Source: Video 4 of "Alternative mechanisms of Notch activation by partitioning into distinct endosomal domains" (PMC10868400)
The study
The authors use cultured Drosophila cells to ask where the receptor Notch sits on the endosome membrane, and how ubiquitin ligases and ESCRT complexes (which sort cargo into vesicles inside the endosome) affect its location and ligand-independent activation.

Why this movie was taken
It is one of a set of live movies comparing control cells with cells in which a regulator is altered. Here S2R+ cells were treated with RNAi against Shrub, an ESCRT-III component. Green is Notch with EGFP inserted in its intracellular domain; red is human caveolin-1-mRFP, used as a reporter of cholesterol-rich, raft-like membrane. Overlap looks yellow or orange. A far-red endosome membrane marker (SNAP-2xFYVE) was also imaged, but only green and red are evident in the frames supplied. Single panel. Spinning disc confocal, average projection of three planes, one frame every 10 s at 25°C; the printed clock (min:s) runs from 00:00 to 06:40. Scale bar 2 µm.

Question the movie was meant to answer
How are Notch and the caveolin-1 marker distributed relative to each other on the endosome's limiting membrane, and does this change or stay the same over time?

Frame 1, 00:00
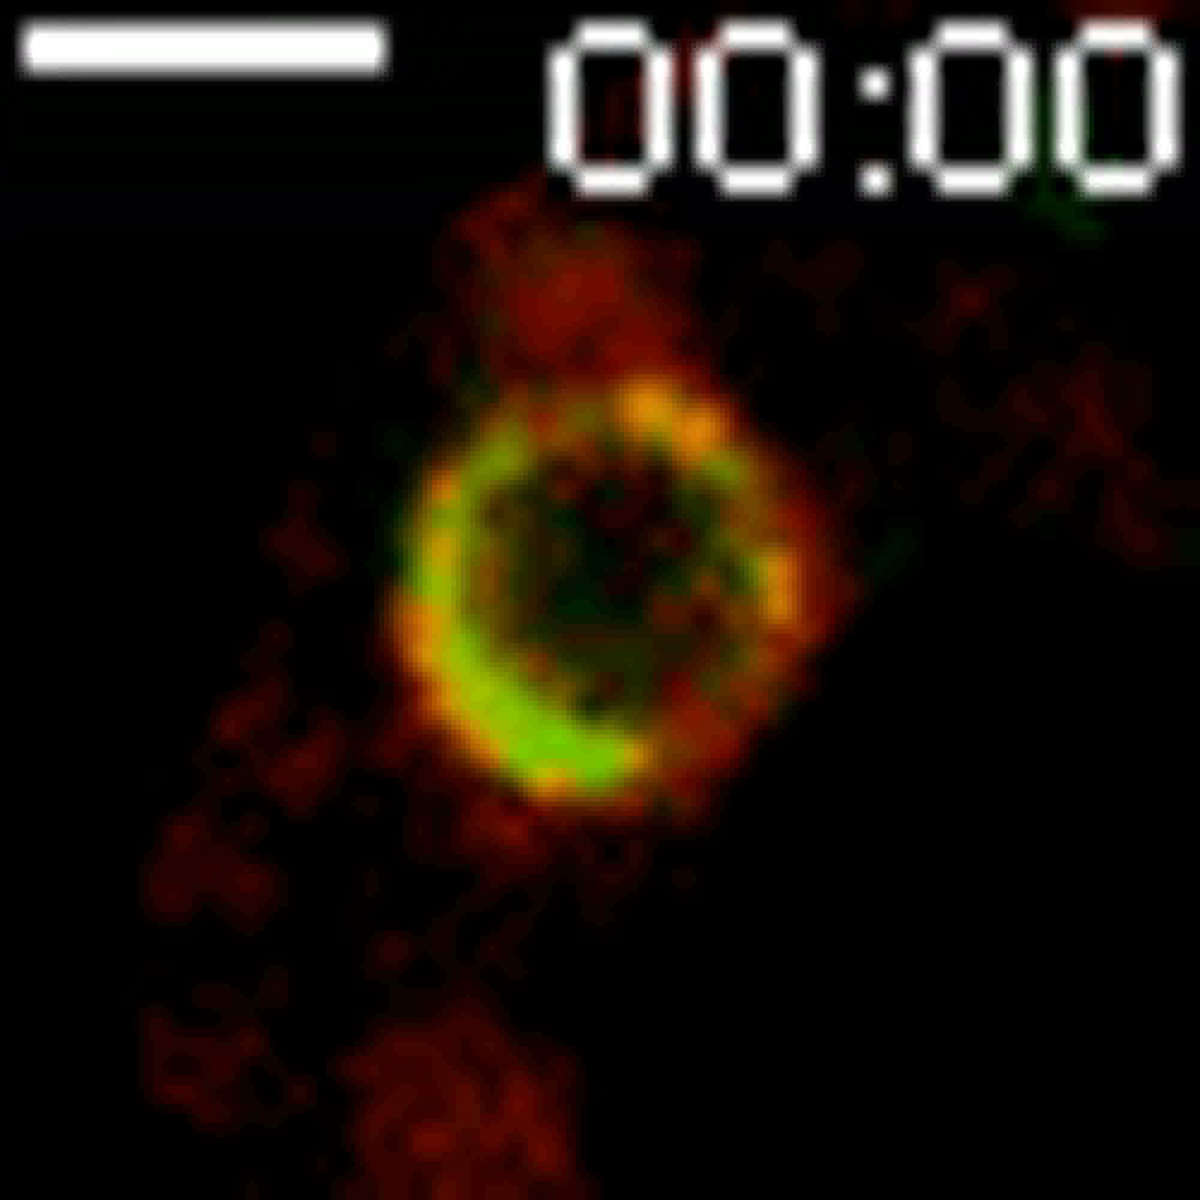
Notch is a single-pass receptor that is continually endocytosed, even without ligand. Normally, ubiquitinated Notch is gathered by early ESCRT complexes, and ESCRT-III, whose core filament subunit is Shrub, pinches the membrane inward into intralumenal vesicles bound for degradation. Notch left on the limiting membrane keeps its intracellular domain facing the cytosol, where, as known from other work, it can be activated without ligand (PMC8961608). With Shrub depleted, that last scission step should be impaired, so the movie asks whether retained Notch stays in, leaves or mixes with the cholesterol-rich membrane reported by caveolin-1.

At the start, this endosome, about 2 µm across, carries most of its Notch and caveolin-1 on the limiting membrane, with only faint signal of either in the lumen, consistent with poor internalisation, though one frame without a control cannot prove it. Notch is polarised: it fills a long continuous arc over nearly half the circumference and is weaker elsewhere. Caveolin-1 rings the organelle more evenly and is at least as strong along the Notch arc as elsewhere, so the two broadly share membrane around the rim (correlation about 0.6). Their proportions still differ: relative to Notch, caveolin-1 is nearly three times richer where Notch is scarce, including the stretch beside the arc. Notch is therefore concentrated within membrane that also carries caveolin-1, rather than clearly excluded from it.

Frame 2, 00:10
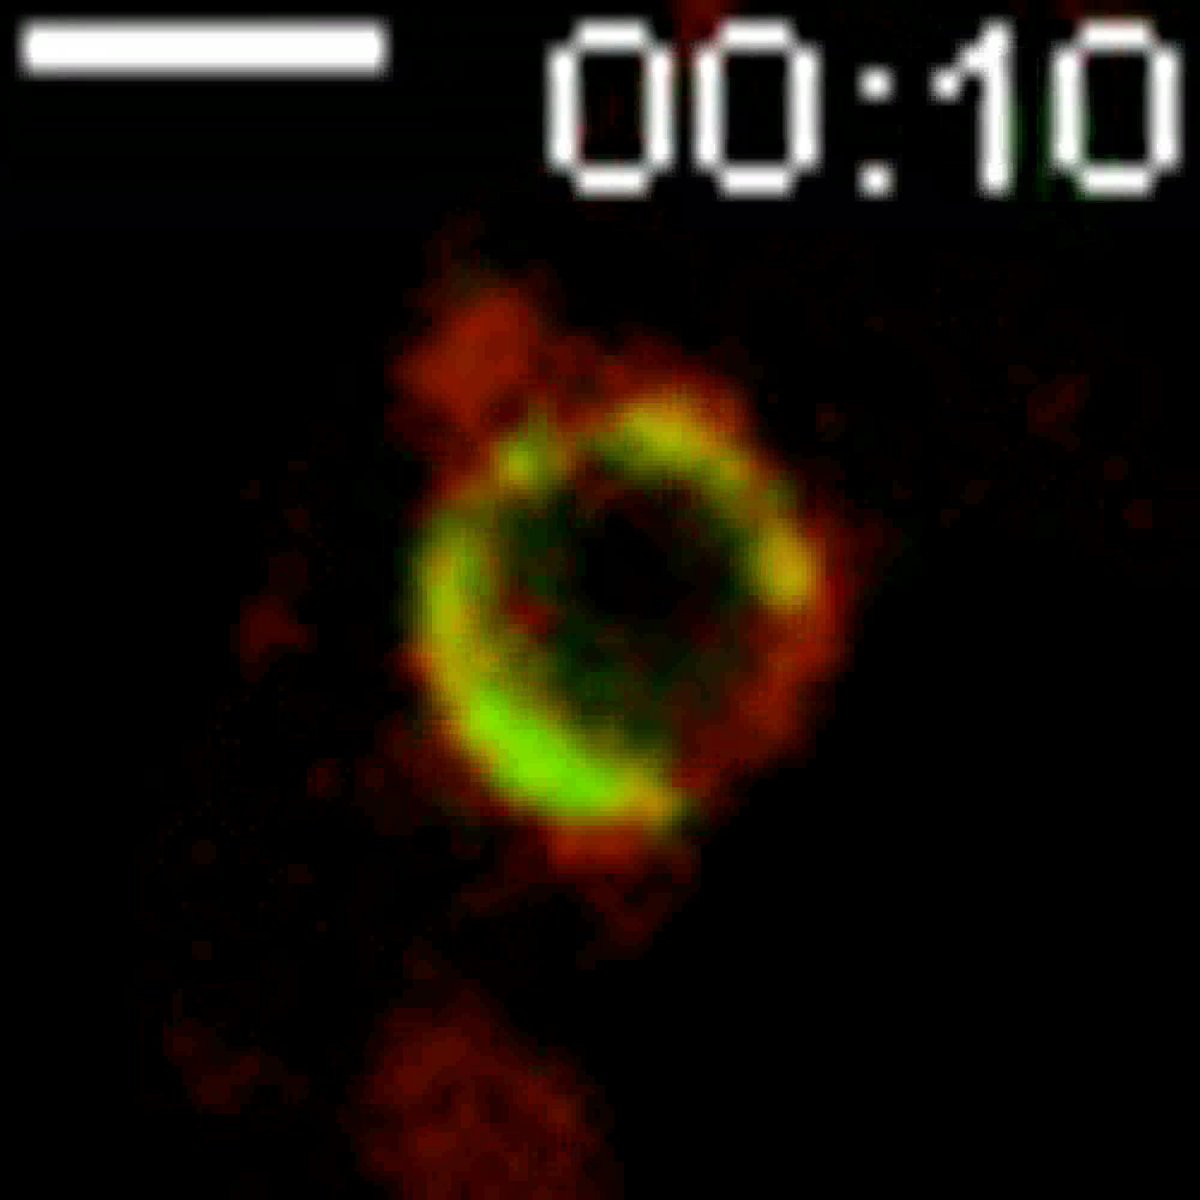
Notch stays concentrated in the same long arc of the limiting membrane, while the caveolin-1-rich stretch beside it still holds little Notch. That persistence is informative: a freely diffusing membrane protein (roughly 0.1 µm²/s in other membranes) could spread a micron or more in 10 s. Something probably restrains Notch, such as an ESCRT-0/clathrin coat, which acts upstream of Shrub, or a lipid-domain boundary, though one interval cannot tell these apart.

The smaller Notch patches are less fixed. Those on the opposite side now form a more continuous band with a stronger Notch contribution relative to caveolin-1, and a separate patch stands out between them and the main arc. Local redistribution could explain this, but so could slight rotation or a focus shift. The neighbouring caveolin-1-positive, Notch-poor structure has moved about half a micron around the endosome's edge, probably as a separate compartment, with no visible fusion. The lumen remains weakly labelled.

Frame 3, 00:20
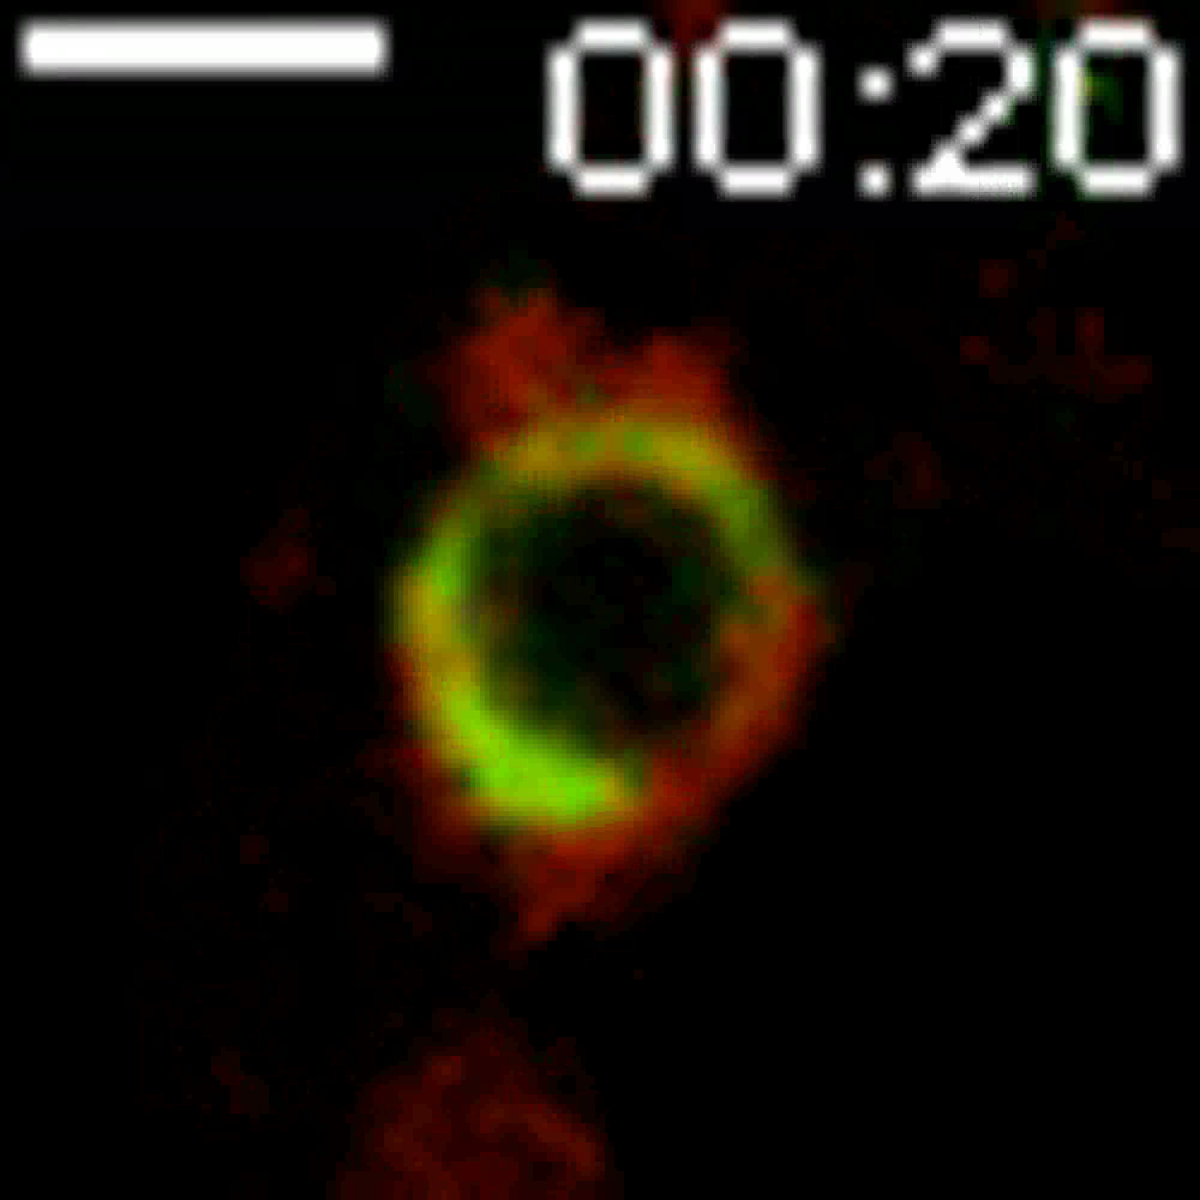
Notch now looks like two pools that behave differently. The dense arc still holds its place and ends sharply against the caveolin-1-dominated stretch, which remains Notch-poor. On the other side of the endosome, the isolated patch and the discontinuous band have become one more even band in which Notch and caveolin-1 overlap, and the bright spot at the band's far end has dispersed. Those patches were therefore not lasting domains.

Evening out over about a micron in 10 s fits lateral diffusion, so Notch in the mixed membrane may be fairly free while the dense arc is held by a coat, clustering or a lipid boundary. Tilting of patches through the three averaged planes could look similar, but simple in-plane rotation would also have shifted the dense arc. Caveolin-1-positive, Notch-poor membrane outside the endosome now shows two lobes against the mixed band, without clear evidence of fusion. The lumen remains weakly labelled.

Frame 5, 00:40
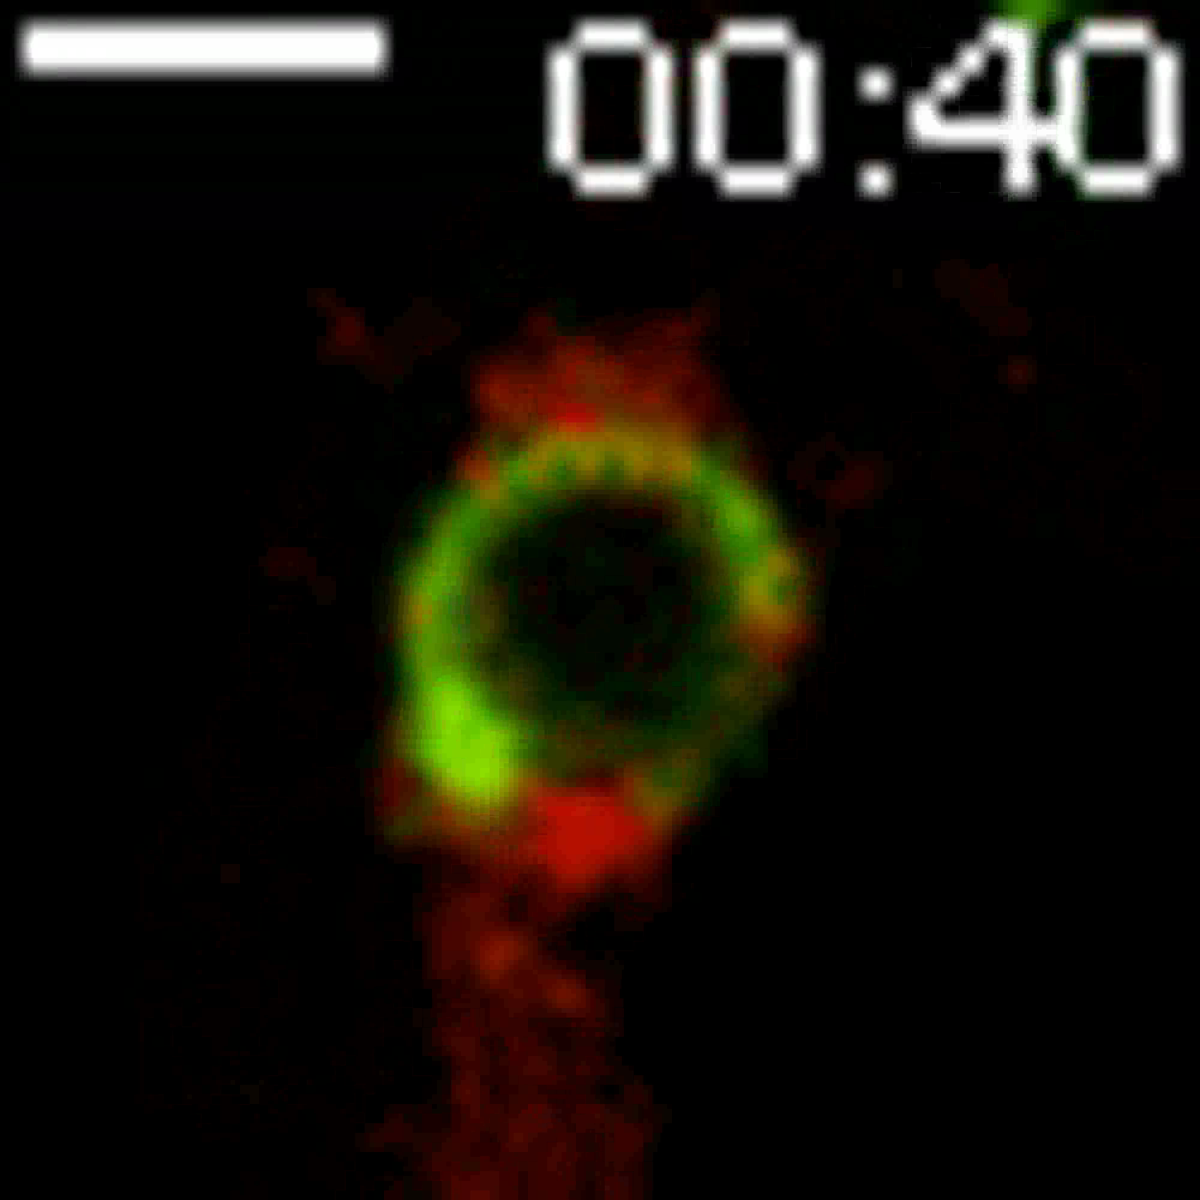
Notch's dense domain is not anchored: it shortens into a compact, bright cluster and retreats about half a micron around the limiting membrane. Caveolin-1 dominates the stretch Notch vacates, building from a modest patch into a strong, Notch-poor one beside the cluster. The two remain segregated while the boundary between them moves, which corrects my earlier suggestion that the dense arc holds its place.

Notch also extends further along the opposite side in the same rotational direction, so partial rotation of the endosome probably contributes. Rotation alone would not shorten the dense domain, however. Coalescence of smaller clusters, or line tension at a lipid-phase boundary, could compact it, though tilt through the averaged planes remains possible.

A caveolin-1-positive compartment, previously separated by a gap, now reaches the endosome beside the new patch. It may overlap or supply that patch, but contact does not establish fusion. The lumen stays weakly labelled.

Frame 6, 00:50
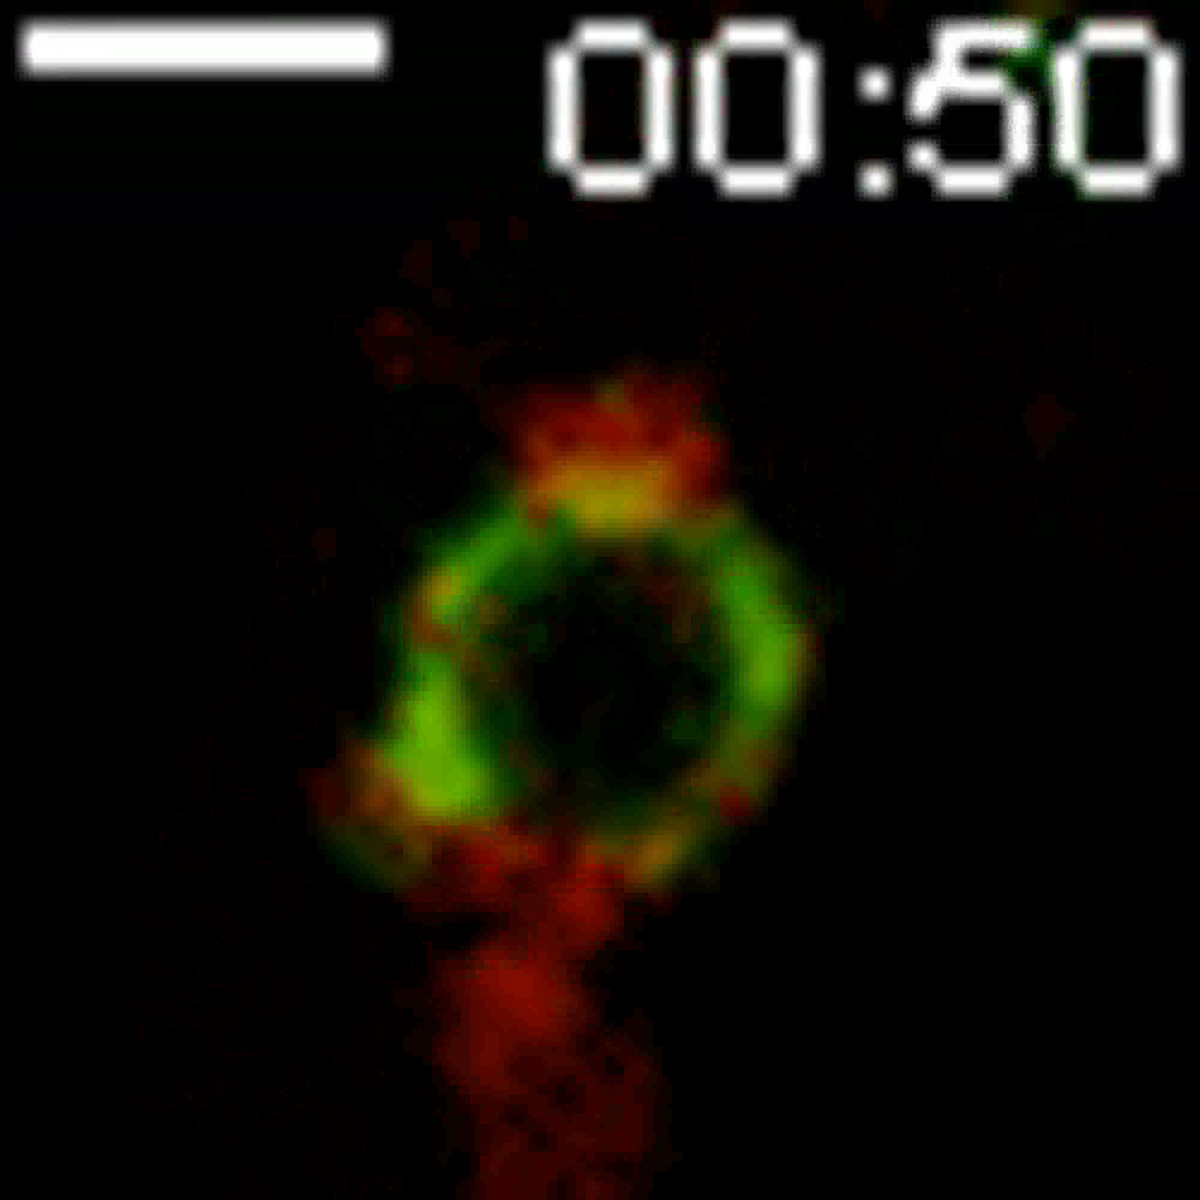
Notch is again redistributing along the limiting membrane. The dense cluster dims, broadens and takes on a wedge shape, so its compaction 10 s earlier was short-lived, although a change of tilt could also dim it. Meanwhile Notch on the opposite side forms a longer, more continuous arc, and the caveolin-1 spot at that arc's end advances about half a micron in the same rotational direction. This strengthens the case for partial rotation. A small caveolin-1-positive, Notch-poor break now separates the cluster from the rest of its side.

Notch and caveolin-1 overlap in a shorter, stronger patch directly under the caveolin-1-rich structure. That structure follows the endosome as it shifts about 0.3 µm, which suggests a tether or shared membrane, or simply common cytoplasmic movement. The strong caveolin-1 patch beside the cluster has broken up, while signal rises in the adjoining compartment. It was therefore not a stable domain and may have belonged partly to that neighbour. The lumen remains weakly labelled.

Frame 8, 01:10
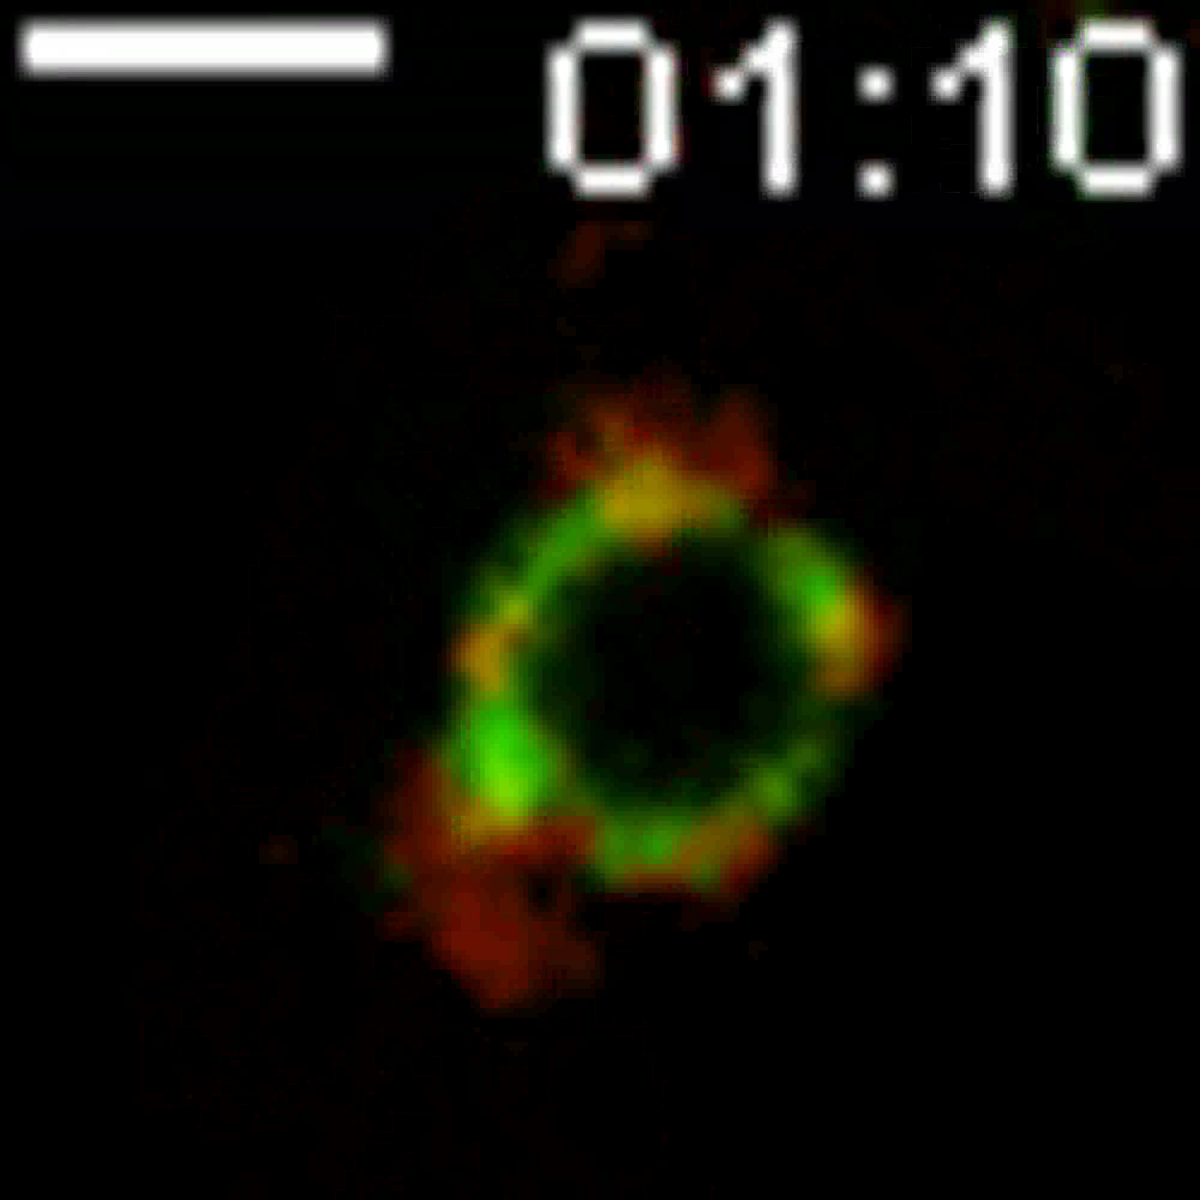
Notch breaks from long arcs into several shorter domains, separated by membrane where caveolin-1 is stronger or both are weak. The broad arc opposite the dense cluster shrinks to a short patch overlapping caveolin-1. That caveolin-1 first appeared as a projection outside the arc, so it may come from a docked compartment or a protruding domain; fusion is not shown. Notch also appears in the formerly caveolin-1-dominated stretch beside the cluster, leaving only a narrow break.

The cluster dims, then becomes compact and bright again at nearly the same site, against the caveolin-1-rich neighbour. Its dispersal was therefore reversible or partly a focus effect. The cluster, the small mixed patch beside it and the patch under the caveolin-1-rich cap keep their relative order and angles, so in-plane rotation, which I favoured earlier, explains little here. Local clustering or domain exchange, or tilt, fits better.

The lumen stays weakly labelled, consistent with Notch remaining on the limiting membrane.

